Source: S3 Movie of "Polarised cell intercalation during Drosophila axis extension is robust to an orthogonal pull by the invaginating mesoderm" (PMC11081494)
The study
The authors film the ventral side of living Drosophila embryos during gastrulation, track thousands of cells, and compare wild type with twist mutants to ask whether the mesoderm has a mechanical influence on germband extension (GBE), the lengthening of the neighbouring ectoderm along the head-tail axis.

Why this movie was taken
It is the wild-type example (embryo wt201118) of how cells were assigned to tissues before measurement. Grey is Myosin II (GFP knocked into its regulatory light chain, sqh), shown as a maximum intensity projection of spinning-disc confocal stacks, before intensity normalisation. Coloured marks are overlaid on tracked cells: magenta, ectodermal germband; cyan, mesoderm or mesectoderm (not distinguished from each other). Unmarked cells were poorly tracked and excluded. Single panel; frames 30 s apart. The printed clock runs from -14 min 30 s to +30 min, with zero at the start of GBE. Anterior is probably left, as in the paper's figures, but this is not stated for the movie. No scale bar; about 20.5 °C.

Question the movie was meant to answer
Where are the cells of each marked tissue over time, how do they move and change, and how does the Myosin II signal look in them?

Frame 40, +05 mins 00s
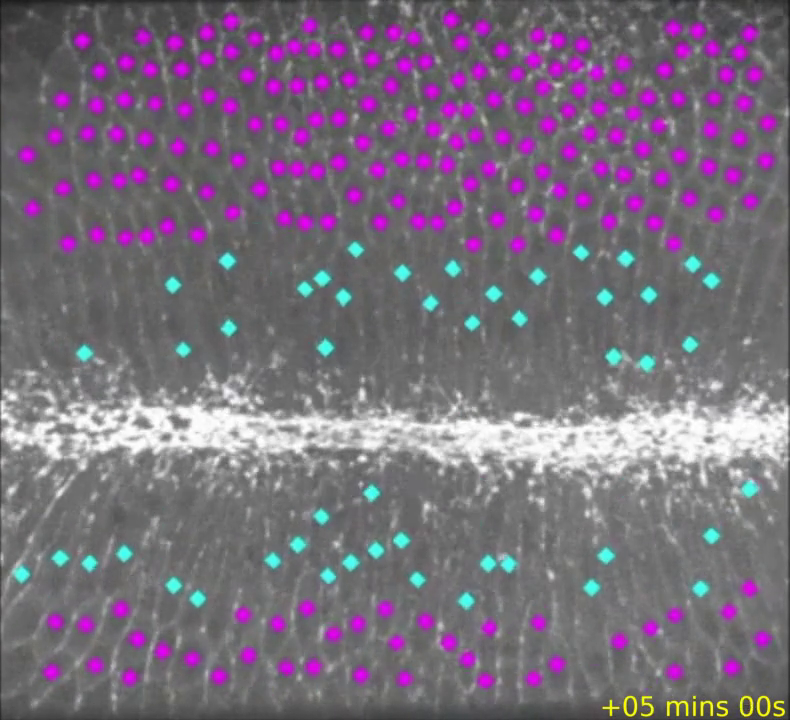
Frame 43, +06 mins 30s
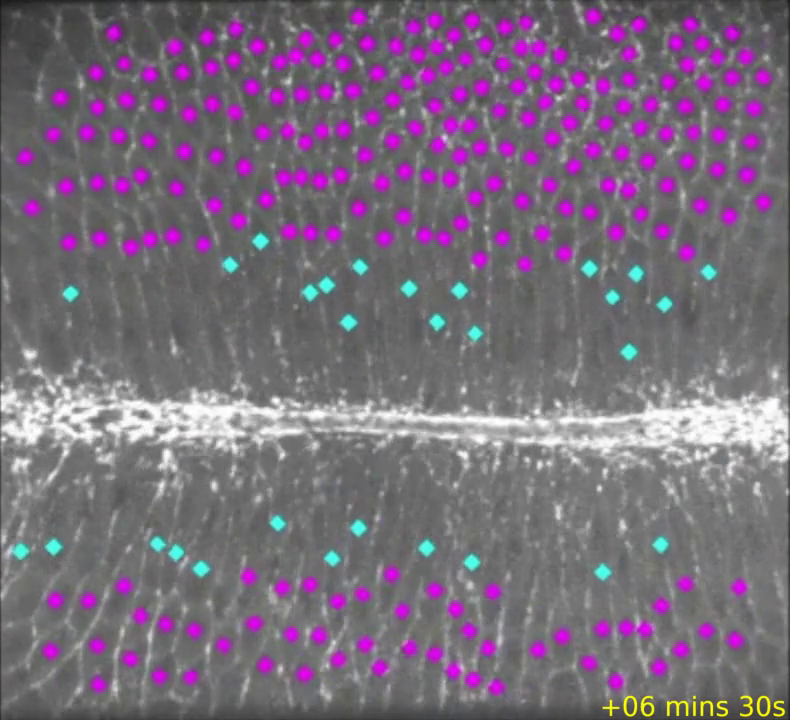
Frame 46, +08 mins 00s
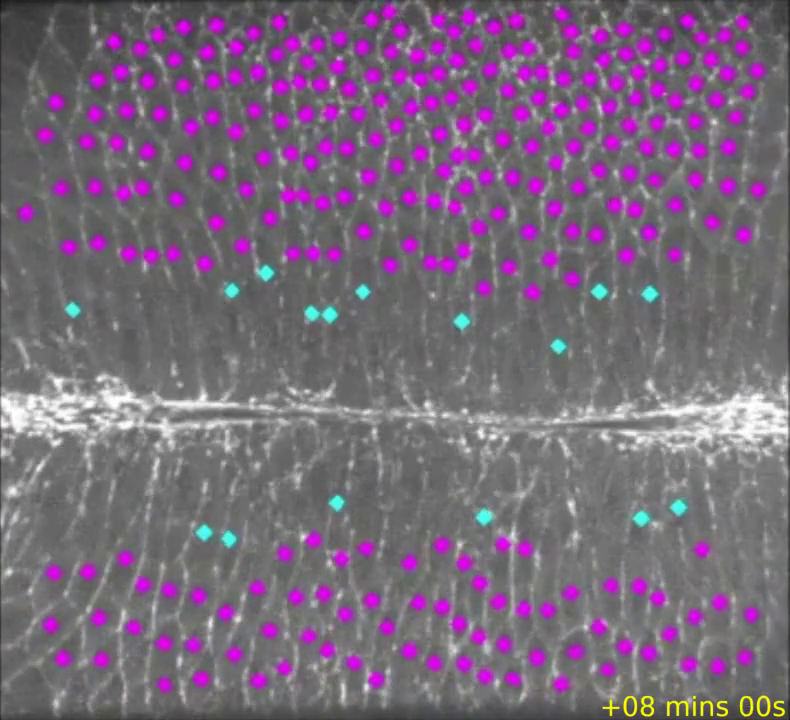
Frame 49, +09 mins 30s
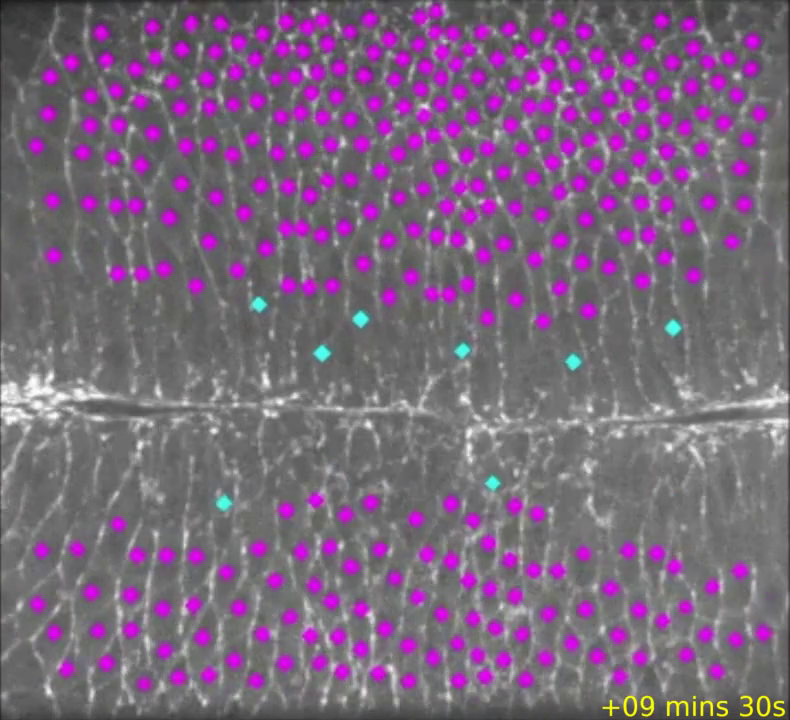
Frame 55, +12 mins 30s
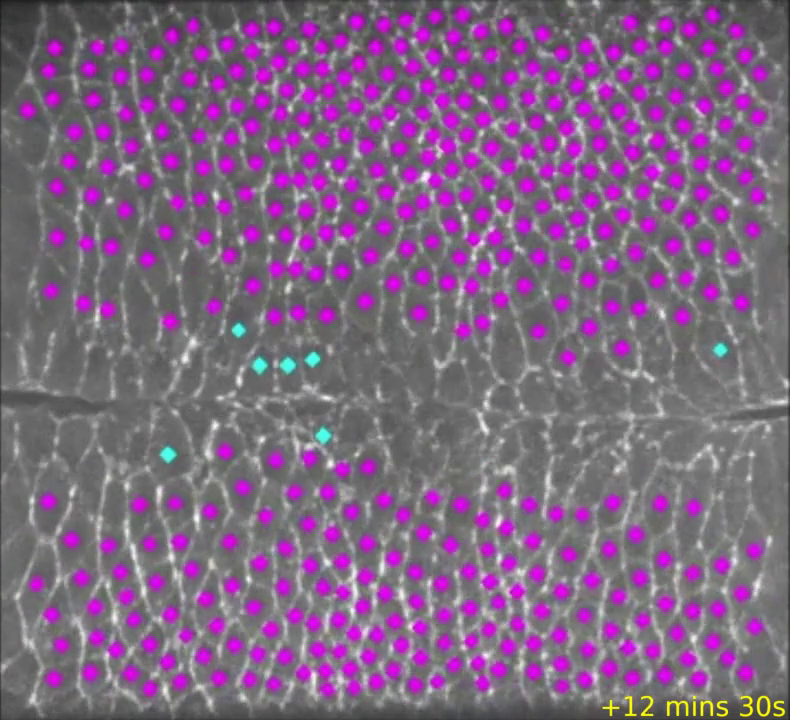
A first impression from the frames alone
Germband flows inward fastest after the visible surface Myosin mesh has faded. The dense mesodermal mesh is strongest before about +5 min, while the near germband edge hardly moves and cells stretch. Midway, the mesh then thins to paired lines and a faint seam (+6.5 to +9.5 min). Both flanks now advance fastest, outer rows nearly keep pace with edge rows, and the stretched cells shorten. Inflow therefore peaks as visible apical Myosin falls. Other work describes a slow contractile phase followed by a rapid folding phase that needs less apical actomyosin. Here that switch could be a snap-through of the fold, with elastic recoil or ectodermal compression carrying tissue inward, and might itself release extension. The main alternative is that equally active Myosin has simply sunk below the projected layers.

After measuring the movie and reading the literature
Flanks rush inward as surface myosin disappears
In one gastrulating fly embryo the side tissue moved toward the belly midline fastest as the bright motor-protein band there vanished from the surface, which matches the already published rapid-folding step, and its cells shortened back only afterwards.

When a fly embryo folds its mesoderm inward, apical Myosin first shrinks the ventral surfaces, then the strip sinks. The first reader saw the germband move in fastest once the bright mesh had gone. What cannot be tested here should come first: these are surface projections, so neither Myosin at depth nor the force behind the movement can be measured, and only one wild-type embryo is available.

The movement is real. All 136 germband cells followed from +5 to +11 min approached the midline faster late than early. Corrected for a rolling embryo, inflow rose to 11.5 pixels per frame at +8.75 min and fell to about 3 by +15. The membrane movie of the same embryo agrees; the one twist movie measured, without invagination, has no such peak. Midway along the furrow the mesh had halved by +6.5 min. But in one of five columns inflow peaked before half-fade, and in another only 0.25 min after, so the title holds midway, not at both ends.

What happens to the cells? At the peak speed is nearly the same from near to far rows, and single cells show no net shortening: 46 shorter, 50 longer in the main row. Shortening begins near the midline from about +9.5 min, in 29 of 32 cells. Averaged cell height in a fixed window falls earlier, and the outermost row was still lengthening, so the shift is not perfectly rigid. Still, recoil of the germband is an unlikely driver of the peak. Recoil of the unmarked mesectoderm, and push against pull, remain untested.

Vanishing surface Myosin need not mean lost contractility. The authors score this embryo's mesoderm as internalised at +7.5 min, and the mesh narrows to lines and a seam. That it sinks is inference.

The source paper shows ventral trajectories, stretch then shrinkage, strain reversal and discusses restoration of cell length. I found no inflow-speed curve. The nearest paper, PMC9081377, reports the same abrupt acceleration of furrow and ectoderm and calls it snap-through. Cohort-like lateral movement and folding after late actomyosin loss are also published.

The idea that the switch releases axis extension fails a simple check: extension rate climbs over the same minutes in all six twist embryos too, on average higher. This is a correct sighting of a known event.

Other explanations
1. Myosin truly declines while folding continues by snap-through under ectodermal compression. SEEN: timing compatible. UNTESTED: surface projection cannot separate loss from sinking, and motion cannot separate push from pull. Published inhibition and modelling favour a compression-assisted step. About 20% that real decline contributes substantially.

2. Elastic recoil of the stretched germband drives the peak. Tested and came out against: at +7.5 to +9.5 cells show no net shortening (6 shorter/7 longer near; 46/50 next), and shortening starts from about +9.5 (29 of 32). The falling window-averaged height speaks for it but is not upheld by single cells. About 7%. Recoil of the largely unmarked mesectoderm strip is untested.

3. Germband convergence by intercalation drives the peak. Against: 1 of 1 twist movie lacks it, while DV intercalation is similar in both genotypes. About 5%; plausible for the slower later inflow.

4. Artefact. Roll is real but two corrections agree on the peak; S1 agrees; frames are unique; saturated pixels 1% or less. Under 3%.

5. The switch releases axis extension. SEEN in the paper: this embryo's AP strain rate does climb from about +5 to +11, but all 6 twist embryos climb too, on average higher. So not required. About 3%.

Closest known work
NEAREST: PMC9081377 (opened). Tracks ventral and lateral cells (representative of N=3 embryos) and reports rapid acceleration of furrow invagination and ectoderm movement immediately after the transition, interpreted as snap-through buckling under ectodermal compression. Same event, same interpretation. Differs: cross-sections, and no pairing with surface Myosin fade in the passages read. Left as new: only that pairing and the timing of shortening after the peak, in one embryo.

PMC8896829 (opened): acute actomyosin loss after the transition does not stop invagination; ectoderm shortens apicobasally and moves ventrally even without mesoderm invagination. In essence the test the first reader proposed.

PMC4846315 (opened): maximal constriction and internalisation rates are separate in time; from about +6 min on its own clock lateral cells move ventrally as a compact cohort; left and right shifts can be unequal.

PMC5843464 (opened): Myosin-driven flow model agrees poorly during invagination because cells leave the surface, and needs a ventral 'cut' with an imposed pull.

PMC11081494 (source, opened). PMC9187723: search result only, not opened.

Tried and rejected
Raw single-flank speed: rejected, mixes roll with inflow. Pooled ectoderm plus mesoderm marks: kept only beside a germband-only measure, because before about +5 the pool includes mesoderm and gives a higher early speed. The early rise to 6.3 px/frame near -6 min: seen in the pooled measure, cause not tested, not in the germband-only upper flank (-0.3 at -5.75). S1 midline by largest gap: unreliable before +1. Window-averaged cell height as evidence of recoil: replaced by single-cell tracking. Local coupling of mesh loss and inflow: fails at the right end, lag only 0.25 min at the left end. S1 outer row lengthens at +7.5 to +9.5 (61 longer/22 shorter), against strictly zero strain everywhere.

